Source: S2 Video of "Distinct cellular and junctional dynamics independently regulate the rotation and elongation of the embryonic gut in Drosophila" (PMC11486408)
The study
The authors film the hindgut, a tube made of a single layer of epithelial cells, in living Drosophila embryos. They change the activity of chosen genes and ask what this does to the shape of the tube and to the behaviour of its cells.

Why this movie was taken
It shows the hindgut in an embryo homozygous for shotgun R69, a null mutant of the cell adhesion protein E-cadherin, for comparison with wild type. A Gal4 driver expresses two markers in the hindgut epithelium: myr-GFP (green, membranes) and RedStinger (magenta, nuclei). One panel, live confocal imaging from the dorsal side, anterior at the top. Filming starts at late stage 12; one frame every 5 min, with a printed clock running from 0 to 120 min, at 23–25°C. Z-stacks were recorded; the paper does not say whether this movie shows a projection or selected planes. No scale bar in the frames.

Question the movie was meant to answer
How do the shape, length and orientation of the hindgut tube behave over two hours in an embryo without zygotic E-cadherin?

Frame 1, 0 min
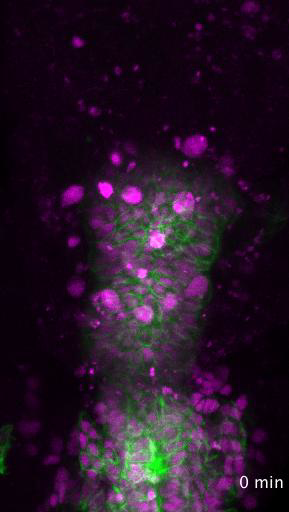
The hindgut at this stage is a short, wide epithelial tube lying near the midline. Its cells are held together by adherens junctions in which E-cadherin links neighbouring cortices and transmits actomyosin tension. In wild-type embryos the tube lengthens by convergent extension, as cells intercalate by remodelling junctions, while its symmetric, ventrally pointing hook twists 90° to point rightward. The twist is driven by chiral cell sliding, which does not need junctional remodelling (PMC5997448). Earlier fixed work found that E-cadherin mutant hindgut cells lose their chirality and the tube turns at random or not at all (PMC5891590). The shotgun null asks how far each process can go without zygotic E-cadherin, although maternally supplied protein probably carried the epithelium this far and may still persist.

At 0 min the tube has formed and remains coherent: myr-GFP outlines closely packed cells, and RedStinger nuclei fill a broad trunk, nearly straight and without a clear sideways curve. Its front is probably the crest of the hook, where the gut dives ventrally, rather than its end. It narrows slightly before meeting the posterior region, where strong myr-GFP at the midline probably marks converging membranes around the lumen, flanked by many distinct nuclei, perhaps of the rectum or anal pads.

Large, bright RedStinger bodies lie over and around the tube, with smaller fragments scattered anteriorly. Some look lumpy, so they are probably macrophages carrying dead, labelled cells, or cells shed from the epithelium; a single frame cannot distinguish these, nor show when the cells were lost.

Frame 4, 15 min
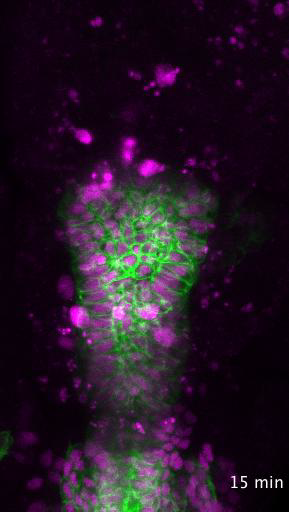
The posterior end of the hindgut is being drawn backward while its front holds its place, so the visible tube spans more of the body axis and its wall stays continuous. The posterior region and its bright midline membranes shift back by about a fifth of the visible tube length, mostly in the last 10 minutes, while a labelled patch to one side of the tube stays nearly put, so stage drift is unlikely. The rear part of the trunk looks slimmer and a dim neck opens behind it. Finishing germ-band retraction could pull the tube this way; cell rearrangement, or tilting of the tube, could also contribute.

Myr-GFP now resolves polygonal cells seen end-on and side-wall cells with nuclei elongated across the tube, as expected of a columnar epithelium. This sharpening may reflect focal depth rather than more marker, but it shows cells still closely packed, perhaps through maternal E-cadherin. No left-right curve has appeared.

Several bright RedStinger bodies move anteriorly, against the posterior gut's motion, and change shape, which favours migrating macrophages over passively shed cells.

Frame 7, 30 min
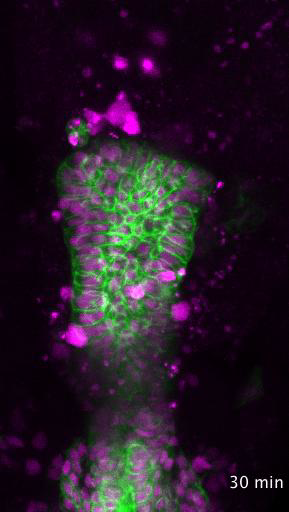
The hindgut's front now advances, but the abrupt step between 20 and 25 min is shared by the trunk and most of the posterior region, so it is largely a forward shift of the whole gut or embryo, not sudden elongation. The posterior region then settles partly back by 30 min while the front holds, leaving the trunk modestly longer in this view with little narrowing. About a third of the earlier backward movement has been reversed. The newly dim stretch behind the trunk suggests that bending or a change of focal plane also contributes.

The wall remains continuous: myr-GFP outlines packed columnar cells along both sides and around the rounded front. Residual maternal E-cadherin or other adhesion systems could explain this. The right shoulder slopes back slightly, too little to call a left-right turn.

A compact body carrying myr-GFP and several RedStinger fragments appears at the left front edge, suggesting hindgut-derived material, in either a dying cell or a macrophage. Nearby bodies cluster and change shape, still favouring macrophages, but now travel forward with the tube, so their direction alone says less.

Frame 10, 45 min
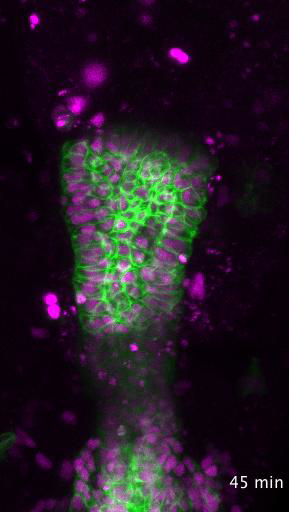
The hindgut trunk keeps its shape while it shifts forward relative to the nearly stationary posterior region. Tissue at the front, middle and rear of the trunk all advance by similar amounts, so the trunk itself lengthens by only about 3% and does not narrow, while the dim stretch behind it opens. The distance between front and posterior tissue grows by about 7%. The right shoulder's slope does not grow into a curve, and there is no left-right turn. With the rear nearly stationary, continued pull from germ-band retraction seems minor here; straightening of the tube behind the trunk could produce this. Cells could still exchange neighbours without yet changing tube shape.

Side-wall cells remain columnar and myr-GFP contacts show no gaps, so adhesion still suffices to hold the wall together. By 45 min the front margin blurs while the left corner stays sharp, probably because the front slopes ventrally out of focus. The persistent dim stretch behind the trunk also fits a bend in depth.

Ahead of the tube, a large RedStinger body stretches, advances with a tapered tail and then rounds up, strengthening the macrophage interpretation. The neighbouring fragment-filled body loses myr-GFP but keeps RedStinger, perhaps because phagosomal acidity quenches GFP, though focus could contribute.

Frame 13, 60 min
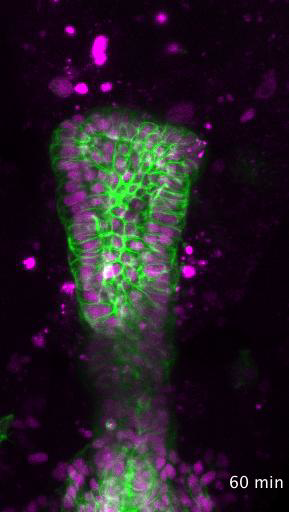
The hindgut's front advances again, mostly in the first 10 minutes, and then stalls. Posterior tissue moves forward only briefly and is back, slightly behind its start, by 60 min, so shared movement explains little of the net change. The distance from front to posterior tissue grows by about a tenth, and rows of trunk cells also spread along the axis by about 9%. The trunk does not narrow as it lengthens and its front stays broad, so this gives little evidence of strong convergent extension; a change of tilt could contribute. The slight sideways shift is largely shared with the posterior region, so it is not a left-right turn.

The front margin sharpens again, supporting loss of focus as the cause of its earlier blur. Behind it, a row of nuclei lies outside a transverse line of strong myr-GFP, probably the front wall's apical surface. Faint right-wall membranes also emerge in the dim stretch, favouring a continuous tube at another depth over a break.

One cell in the rear trunk becomes bright for both markers, perhaps rounding or dying. RedStinger fragments collect at the right front corner, but their origin is unclear.

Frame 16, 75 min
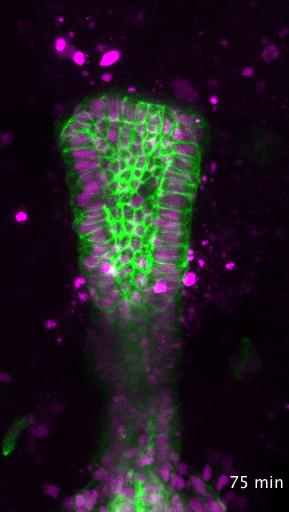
The hindgut lengthens by about a tenth in this view while staying nearly straight. Posterior tissue moves back mainly in the first 5 minutes, then the front advances over the next 10; because the two ends separate, whole-embryo drift cannot explain all of it. Rows of trunk cells spread along the axis by only about 3% and the trunk keeps its width, so most of the gain lies in the dim stretch behind it. Any convergent extension of the trunk is weak, and changing tilt or straightening of a bend could contribute. Trunk and neck shift sideways together, without a left-right curve.

The wall keeps its columnar organisation: tall cells line both sides and the front, and strong myr-GFP along the right wall's inner edge probably marks its apical surface. Between the walls the profiles look smaller beside a dark pocket, perhaps lumen. A more apical optical section explains this as well as apical constriction would. The left rear cells blur, again suggesting a depth change.

The double-bright rear cell persists without visible extrusion, so death remains unproven. Right front RedStinger fragments separate from the wall, indicating they lie outside it.

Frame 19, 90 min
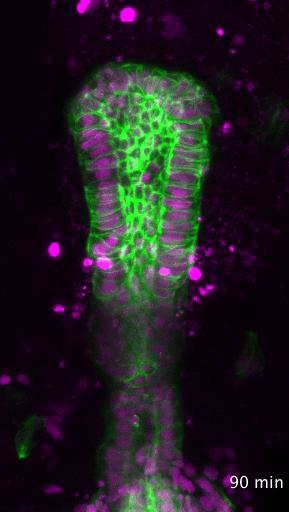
The hindgut keeps lengthening at about the same pace. The front advances throughout the 15 minutes, fastest between 80 and 85 min, while the labelled patch to one side of the tube barely shifts forward and the posterior tissue settles slightly backward, so whole-embryo drift cannot explain it. Trunk cell rows spread along the axis by about 7% and the distance from front to posterior tissue grows by about 8%. The same trunk tissue keeps its outer width to within a few percent, so narrowing by cell intercalation is not evident, and neighbour exchange cannot be followed here. The central strip looks slightly slimmer, which a different section depth could explain. The front rounds but stays broad, leaving the tube club-shaped. Trunk, posterior region and patch all shift sideways in the same direction, so there is still no left-right turn.

The side walls remain columnar without gaps. Overlapping front profiles at 90 min more likely reflect an oblique section than stratification, since columnar front cells were visible 5 minutes earlier. The earlier "lumen" pocket now contains faint RedStinger nuclei, so it may instead be weakly labelled cells.

Arched membranes emerge at the rear of the dim stretch, supporting a bend in depth. Behind it, paired walls flank a probable lumen containing a small double-labelled body, perhaps shed debris.

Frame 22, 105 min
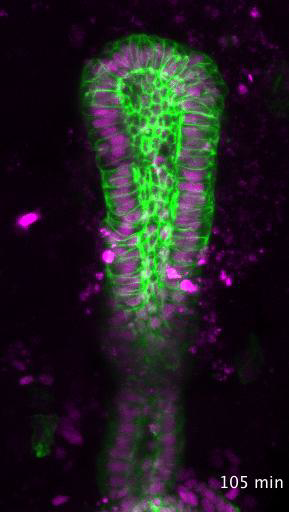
The hindgut keeps lengthening, again without a left-right curve. The front advances through the interval, slowing in the last 5 minutes, while posterior tissue settles backward more toward the end, so the ends separate by about a tenth, beyond any whole-embryo drift. Trunk cell rows spread along the axis by about 6%, yet the trunk keeps its width and the front stays broad, so lengthening is not matched by visible narrowing. Rear cells newly resolved by 105 min suggest that tilt or focus contributes. The front of the trunk swings slightly to the right relative to the posterior tube, but the trunk stays straight.

Front cells now stand as a single tall layer around a continuous myr-GFP arc, probably their apical surface, confirming that the earlier overlap was an oblique section. On the left rear wall, skewed, tapering cells meet at a shallow outer notch, perhaps from local buckling or rearrangement, yet contacts remain closed.

The bright rear cell now sits at the wall's outer margin, as the wall shifts past it. Earlier notes placed it within the trunk, but it may be an overlying macrophage or a basally shed cell.

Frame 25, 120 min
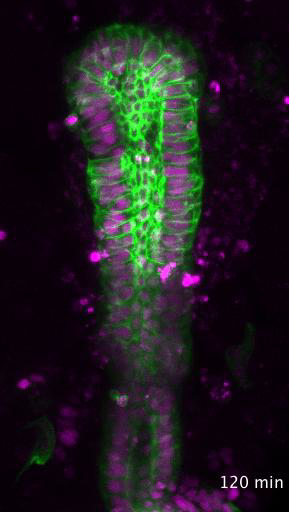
The hindgut ends the two hours longer, but still broad-fronted and without a left-right curve. Lengthening now slows: trunk cells drift forward at a steady, lower rate and posterior tissue moves back only slightly, so the ends separate by about 4% and rows of trunk cells no longer spread apart. The front narrows a little, by less than a tenth, while the middle trunk keeps its width. The front also swings to the left, undoing the rightward swing of the previous 15 minutes and ending slightly left of the posterior tube's axis; the trunk leans as a nearly straight rod. Wall cells with myr-GFP outlines now bridge much of the dim stretch, supporting one continuous tube; a change in tilt or depth probably contributes to the apparent lengthening.

On the left wall, skewed cells and staggered nuclei persist near the notch, consistent with local rearrangement or crowding, without a gap.

In the central strip, a bright nucleus becomes irregular and then two compact double-labelled bodies, more likely apoptotic fragments than a division. The posterior double-labelled body, earlier read as possible luminal debris, moves forward and onto the left wall, so it may instead be a macrophage outside the tube.

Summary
The hindgut is a single-layered epithelial tube whose cells can lengthen it by exchanging neighbours, which requires adherens junctions that hold yet remodel. This embryo lacks zygotic E-cadherin, but maternal protein may persist. At 0 min the tube is short, wide and nearly straight; its visible front is probably the crest of a ventral hook. To 15 min the posterior region moves back, perhaps with germ-band retraction, while the front holds. A forward step at 20–25 min is shared by the whole visible gut. From 30 to 105 min the front and posterior tissue separate by about 7–11% every 15 min, then by only about 4% to 120 min. By then the distance from the front to the broad posterior region has roughly doubled in projection. From 30 min, rows of trunk cells spread along the axis by about 30%, but this accounts for less than a third of the separation; the rest opens in the dim stretch behind the trunk, where tilt, depth or straightening of a bend probably contributes. The middle trunk keeps nearly the same width and the front narrows by about a tenth. Myr-GFP shows tall, closely packed wall cells without visible gaps throughout. Mobile, shape-changing RedStinger bodies around the tube are probably macrophages carrying labelled debris.

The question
Over two hours, the hindgut without zygotic E-cadherin stays continuous and lengthens with little narrowing, and makes no visible left-right turn. Its axis remains nearly straight; the front swings slightly right to 105 min and back left by 120 min. The lack of a turn in this view is clear at 60, 90 and 120 min. In the study's wild-type movie the tube is already clearly curved by 45 min and forms a rightward-pointing hook by 60 min. In its nuclear-tracking movies, each of one hindgut over 60 min, columns of nuclei lengthen by about 20–30% in both mutant and wild type, but the columns tilt by about 10–20° in wild type and by less in the mutant, with no sustained direction. The missing step is therefore probably the directional sliding that twists the tube, rather than elongation; earlier work reports loss of cell chirality in E-cadherin mutant hindguts (PMC5891590). True length remains uncertain without depth information or a scale. One embryo, with possible maternal protein, cannot show whether elongation is slightly reduced, or whether turning is lost or delayed.

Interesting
1. The wall stays columnar and sealed for two hours. Maternal E-cadherin or another adhesion system could be holding it. The coherence is clear, its cause unknown. Staining for E-cadherin and other adhesion proteins, and removing maternal E-cadherin late, would test this.

2. The left wall develops skewed cells and a shallow outer notch by 105 min, persisting to 120 min, while the right wall stays more regular. This could be local rearrangement, buckling, or residual left-right asymmetry without turning. Confidence is low, since an oblique section could mimic it. Three-dimensional segmentation and cell tracking in several mutant and wild-type embryos would separate these.

3. RedStinger bodies surround the tube, and a nucleus in the central strip becomes two compact bodies by 120 min. Large RedStinger bodies and fragments also surround the wild-type hindgut, so much of this debris is probably normal clearance of labelled cells and not a consequence of losing E-cadherin. Macrophages are probable; apoptosis within the mutant wall is uncertain. A macrophage marker, cleaved-caspase staining, and counts inside the wall in both genotypes would test whether loss of E-cadherin adds to it.

